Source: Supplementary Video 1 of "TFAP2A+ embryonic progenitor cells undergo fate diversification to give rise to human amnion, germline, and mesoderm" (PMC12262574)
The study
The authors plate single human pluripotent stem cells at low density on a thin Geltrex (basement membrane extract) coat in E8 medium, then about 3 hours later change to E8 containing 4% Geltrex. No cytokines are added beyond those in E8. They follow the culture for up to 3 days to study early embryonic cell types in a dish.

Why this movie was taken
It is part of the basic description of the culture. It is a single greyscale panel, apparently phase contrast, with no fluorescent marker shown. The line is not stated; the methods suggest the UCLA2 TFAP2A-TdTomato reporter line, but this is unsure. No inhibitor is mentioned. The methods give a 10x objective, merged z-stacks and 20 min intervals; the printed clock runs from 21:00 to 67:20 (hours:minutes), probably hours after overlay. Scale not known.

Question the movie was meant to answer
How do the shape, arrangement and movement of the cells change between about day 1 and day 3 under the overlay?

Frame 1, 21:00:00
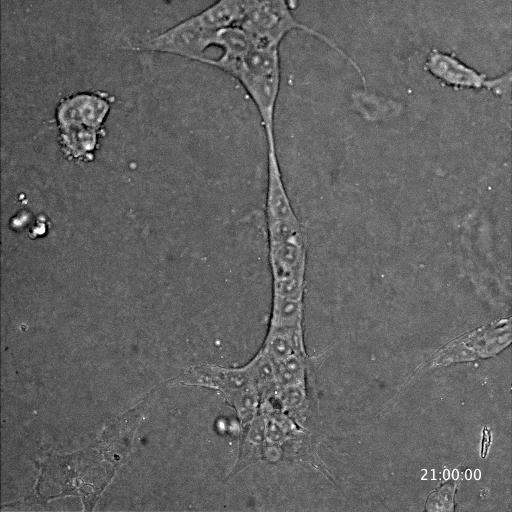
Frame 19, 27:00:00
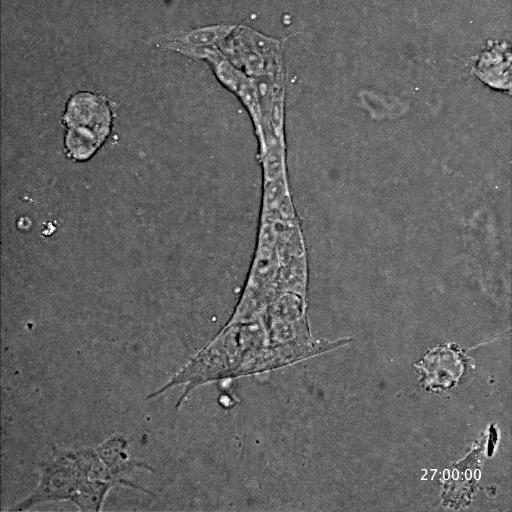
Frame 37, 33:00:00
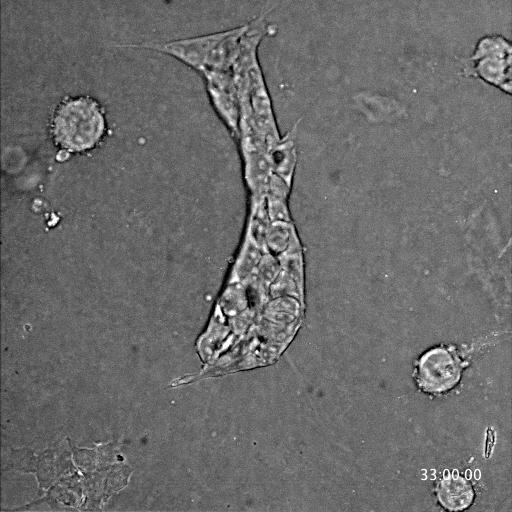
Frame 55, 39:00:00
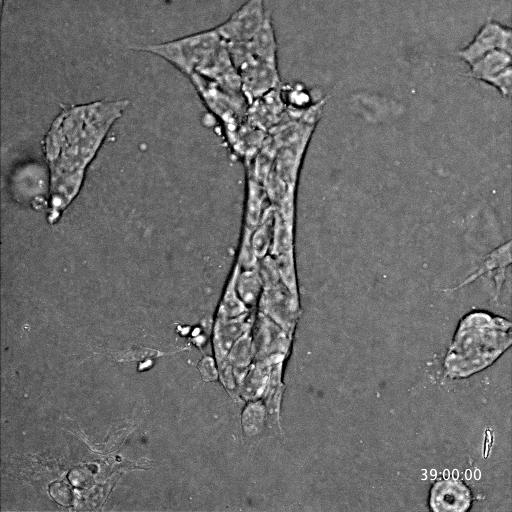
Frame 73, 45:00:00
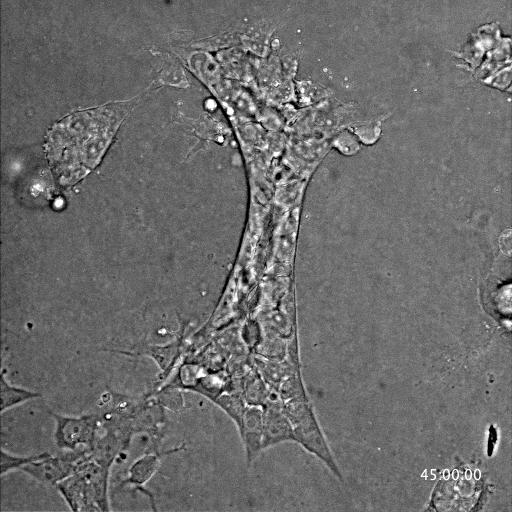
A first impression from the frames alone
Separate clusters round up and then respread on roughly the same schedule. Seen: cells or clusters that do not touch each other go through a similar sequence. They are elongated or blebby at 21-24 h and rounded by about 27-31 h. Most respread at about 35-38 h; the bottom-right one waits until about 44:40. The strand follows a similar course, thickening, recoiling at 32:00-32:40 and re-extending from about 35 h. The notes treated each rounding as a local accident, such as stress, a mitosis candidate or failed adhesion. Inference: a shared cue may first raise contractility or lower grip across the field and then relax it. Candidates are slow assembly of the overlay matrix, cell-deposited laminin, or a time-dependent change in cell state. Few units are in view, and the late bottom-right cluster shows that synchrony is loose.

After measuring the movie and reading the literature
Stem-cell clusters round up, probably after drug removal
In three related films, 8 of 11 small islands of human stem cells rounded up in the first hours, about when the protocol removes a drug that blocks cell contraction, but they spread again at scattered times; the drug as cause is untested.

What could not be tested comes first: no film keeps the drug on, shifts its removal, marks the medium change, or shows these fields before 21 h, and there are too few complete tracks for a synchrony test. Cause is therefore inferred.

The first reader saw separate islands of cells round up and later spread again. The rounding is real but not universal. In the three phase films beginning at 21 h, probably one run, 8 of 11 small units become rounder, five by tracked aspect ratio and three by eye. Five of the eight are round by 25 h; the others take until about 27, 31 and 32 h. Two units are compact from the first frame and one, at the bottom left of the main film, never rounds. The clearest case is a spindle-shaped pair in media-6 that becomes a blebbing ball in one to two hours. The long strand recoils at its lower end at 32-33 h, but its area keeps rising, so it does not follow the same cycle.

Respreading is scattered from 27 to 45 h, with 2 of 10 rounded units still round at 45 h. Four of ten fall at 34-37 h, including three of four in the main film, which explains the first impression of a shared schedule.

The source paper offers a likely trigger. Its Methods include 10 uM ROCK inhibitor from seeding through the first overlay and remove it 24 h after seeding; Fig. 1b shows the step. That is about 20.5-21 h after overlay, close to the first frame. Removing this drug restores cohesion in mouse stem-cell cultures. Returning contractility would make thin, weakly anchored cells retract and bleb.

Several results count against this. Two fluorescent films that run through 21 h show no clear rounding onset, and one of them contains small isolated units. Some units already bleb in the first frame, and if removal came at 24 h on the overlay clock, rounding preceded it. The two non-rounding films were already on the stage, so plate transfer or fresh medium is a serious rival; a small settling shift is shared by all the 21 h films. The bleb measurement failed, so blebbing is a visual judgement. I put drug removal at about 65% for the early rounding. Continued roundness overlaps lumen formation, dated by the paper to about 32 h, and late spreading approaches its EMT at about 44 h.

What is left as new is a descriptive time course of a few clusters. Its use is a caution: early day-1 shape changes here may reflect drug removal or handling and not development. Shifting inhibitor removal independently of overlay and plate transfer would decide.

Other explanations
1) One field-wide cue (matrix maturation, deposited laminin) setting both rounding and respreading: 10%. For: 4 of 10 respread at 34-37 h, including 3 of 4 in the main movie. Against: the range is 27 to beyond 45 h, and 1 of 11 never rounds. Not formally tested.
2) Plate transfer, temperature or fresh medium without a drug effect: 15%. For: settling shift shared by all three movies, and no rounding in the two movies already on the stage before 21 h. Against: rounded states last hours (inference). Cannot be separated from drug removal here.
3) Epithelial and lumen programme: contributor to staying round (dark cavity in the bottom-right sphere; paper dates lumens to about 32 h); does not explain 21-24 h blebbing. About 5% as sole cause.
4) Mitosis or unrelated local accidents: about 5%; multicellular units rounded for hours are not mitoses, but single rounding cells occur.
5) A second medium change near 45 h causing the bottom-right respreading: no image mark found; open.

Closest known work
Nearest opened: PMC2500174 (passages). Y-27632 disperses ES colonies; removal restores cohesion, by time-lapse, in mouse ES; the myosin axis also matters in human ES cells. Differs: no overlay; the passages read describe gradual re-aggregation, not blebbing, rounding and respreading. Left as new: only the descriptive time course of small human clusters under overlay (8 of 11 rounding), with cause untested.
PMC10326346 (passages opened): 2D basement-membrane overlay, RevitaCell or Y-27632 at plating, medium change at 24 h, lumens by days 1-2. Differs: BMP4 added, no cluster shape kinetics in the passages read.
PMC6414319 (NOT opened, abstract only): dynamic blebbing of freshly plated human ES cells, controlled by myosin II inhibition or laminin. Differs: after passaging, not at day 1.

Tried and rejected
Bleb index: failed; clusters and strands score alike. Medium-change search by frame shift and difference: only start-of-run settling, nothing near 45 h. Strand area before 25 h unusable because faint frames break the mask. Edge-cut units judged by shape only. Merged media-4 tracks after 36 h discarded. Red-lower track does not support its by-eye rounding. An earlier argument that media-2 and media-3 hold only large colonies was dropped: media-3 has small units. No shuffle test: too few complete, independent tracks.

